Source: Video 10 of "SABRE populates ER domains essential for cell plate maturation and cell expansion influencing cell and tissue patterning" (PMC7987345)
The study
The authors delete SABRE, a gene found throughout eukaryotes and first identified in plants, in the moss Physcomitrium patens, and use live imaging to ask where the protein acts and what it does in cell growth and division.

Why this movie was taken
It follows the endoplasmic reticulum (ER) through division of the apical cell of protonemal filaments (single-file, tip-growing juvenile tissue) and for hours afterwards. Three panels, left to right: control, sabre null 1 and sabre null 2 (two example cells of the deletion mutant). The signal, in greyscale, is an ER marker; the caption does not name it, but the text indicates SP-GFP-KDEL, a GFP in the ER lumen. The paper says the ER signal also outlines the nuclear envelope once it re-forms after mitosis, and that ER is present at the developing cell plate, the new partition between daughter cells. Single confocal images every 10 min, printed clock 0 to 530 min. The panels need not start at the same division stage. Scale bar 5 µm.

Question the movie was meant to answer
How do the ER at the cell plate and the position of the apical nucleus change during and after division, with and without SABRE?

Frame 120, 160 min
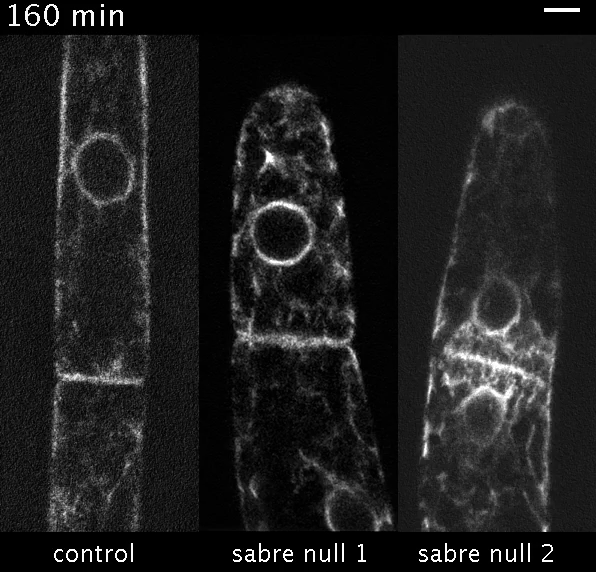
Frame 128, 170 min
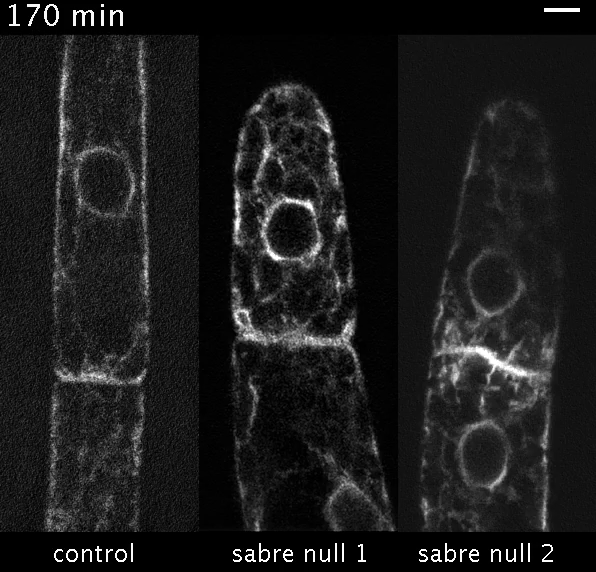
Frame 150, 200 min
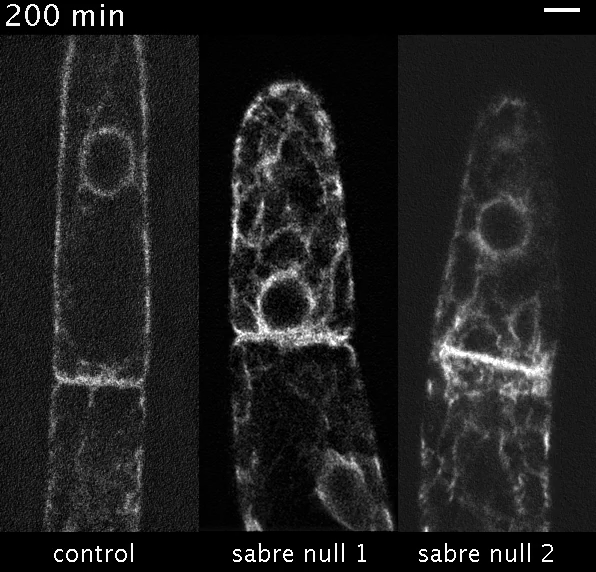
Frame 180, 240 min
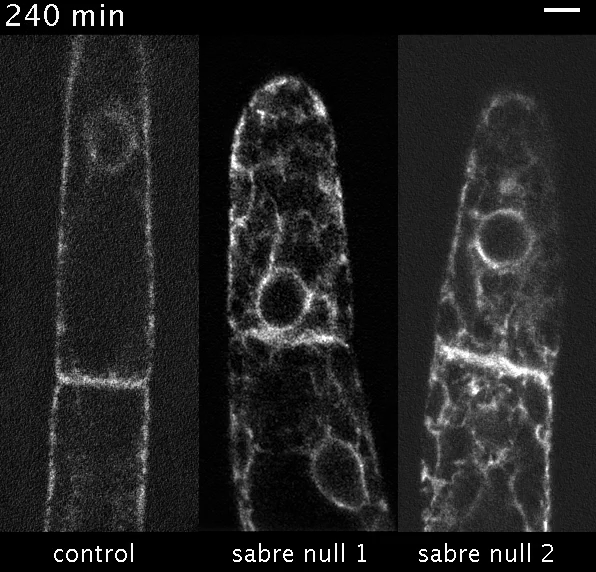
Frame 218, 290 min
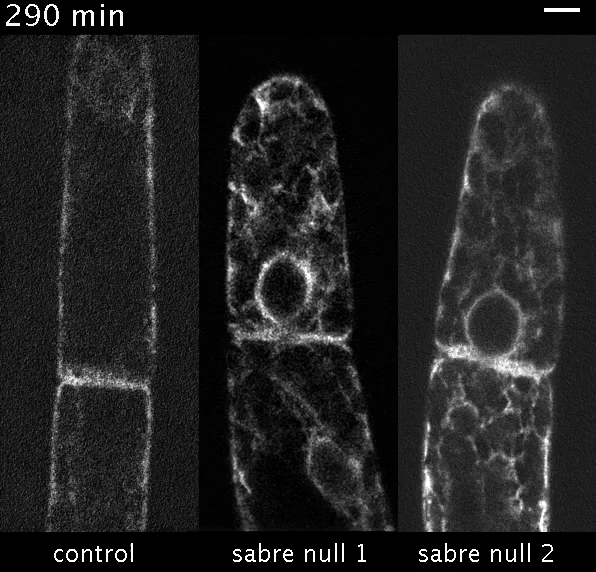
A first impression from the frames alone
Both mutant nuclei advance, then reverse late and stop only at the plate. Seen: null 1's nucleus returns about 10 µm and null 2's about 14 µm, well over an hour after plate formation, with intact envelopes. The control slips 5-6 µm but stays far from its plate. Initial transport works, so the failure is in holding position. Inference: SABRE supports sustained anchorage or limits rearward pull. The fastest part takes about 10 min, which looks more like active transport or release of tension than slow drift.

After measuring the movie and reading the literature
Mutant moss nuclei swing back to new wall
After the tip cell of a moss filament divides without the SABRE gene, its nucleus moves forward, later runs back to the new cell wall, and then advances again; the authors already report this exaggerated return.

What cannot be tested here comes first: the cause. No available movie shows the cytoskeleton and the nucleus together during the return, so 'anchorage' and 'rearward pull' stay inferences.

When the tip cell of a moss filament divides, the front daughter nucleus advances, slips back a little, then follows the growing tip. The source paper names these phases I, II and III. Without SABRE the slip becomes a run to the new wall. In Video 10 this is seen in 2 of 2 null cells and 0 of 1 control. Null 1 falls from 15.1 to 3.9 µm between 170 and 200 min; null 2 from 19.7 to about 5 µm between 250 and 300 min; the control slips 5.5 µm and stays more than 20 µm away. Plates hold still and the envelopes stay closed, so this is neither drift nor another division.

The return repeats in Video 11 with an independent nuclear marker: 2 of 2 null cells retreat about 11.6-11.8 µm, the control about 4.4 µm. The other movies are weaker. The Video 8 null has only begun to move back at its last time point, and the Video 9 null has not returned by 120 min, when that movie ends.

Two parts of the first reader's account need narrowing. The plate is not a final stop: 4 of 4 fully followed null nuclei advance again. And forward transport is not always intact: null 1 lingers by the plate at first, and the paper finds such delay in 39% of null cells. Failure to hold position is therefore one of several readings. The authors offer stronger basal or weaker apical force.

The paper reports the main finding outright, in all 31 imaged null cells, marks it on these same three cells and plots closest approach for 25 cells.

I looked for something left over in the timing. The large run does come late in 4 of 4 null cells, but this depends on definition. Measured from the first 2 µm of retreat, Video 11 nulls begin about 55 and 40 min after nuclear reappearance, against about 35 min in the control; only Video 10 shows a clear delay. A control in Video 9 is still slipping back 60-80 min after its nucleus is visible. In 3 of 4 null cells a smaller slip precedes the run, so the run might even be a separate event. With two to four chosen cells a timing claim is not established. Timing the retreat in the authors' 25 kymographs would decide it.

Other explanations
1. Lost anchor (first reader). For: nuclei stay forward for tens of minutes, then run. Against: the forward phase is delayed in 39% of null cells (paper), interphase motion is less straight, and nuclei leave the plate again (4 of 4). Not separable here from a stronger pull or weaker forward force. 0.35 as a contributor. 
2. Release of tension rather than transport. 6-9 µm in 10 min excludes neither; KCH motors at about 0.44 µm/s (quoted in PMC8298521) are much faster. 0.2. 
3. Late phragmoplast disassembly sets the timing. For: null phragmoplast microtubules persist at 46-48 min when the control's are gone (1 against 1); paper 10 of 10 null cells past 50 min. Against: the two were never imaged together. 0.2. 
4. A separate late event following an ordinary small phase II (3 of 4 null cells have an early slip). 0.15. 
5. Unhealthy cells or light damage: 4 of 4 resume forward motion; the paper normalises to cell length. 0.1. 
6. Drift, focus or splicing: excluded by steady plates and closed envelopes. Below 0.03.

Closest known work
Nearest opened: PMC7987345, the source paper, same cells and same result. Left as new: only unmeasured timing and speed of the return, which my own test supports weakly.
PMC8298521 (opened): moss KCH kinesins redundantly mediate nuclear positioning; the single gtrC mutant is normal; no SABRE.
PMC11708835 (opened): commentary on moss kinesin-13 and -8; no reversal in the passages returned.
Not readable: Leong 2020 (PMC7054034) and Yamada & Goshima 2018 (id PMC6096584 from memory, unverified); what I say of them comes from the source paper.
PMC3982112 (not opened): review of plant nuclear movement.

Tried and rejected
Delayed onset of the rearward step, my earlier claim, was tested with thresholds and weakened. Beyond 2 µm from the forward peak, Video 11 gives about 35 min after reappearance in the control and about 55 and 40 min in the nulls (read): little delay. Video 10 null 1 and null 2 give about 130 and 110 min (a check values converted to the 20 and 150 min reappearance times), against 25-40 min in its control. Video 9's control is still retreating at 99-120 min, about 60-80 min after its nucleus is visible, so controls are not always early. The Video 9 null is out of focus at 60-99 min.
Errors of mine: a check lists Video 11 values in pixels under the label µm (36.4 px = about 11.7 µm; 28 px = 9.0 µm), and for the controls its peak search picks the later advance, so those lines are not used.
Link to resumed tip growth: seen in Video 11 nulls, not in Video 10 null 1; dropped. 
Failed fits: Video 10 control after about 280 min, Video 8 plate, Video 11 null 2 at 410-420 min. Literature searches found no other report of SABRE-dependent nuclear return.

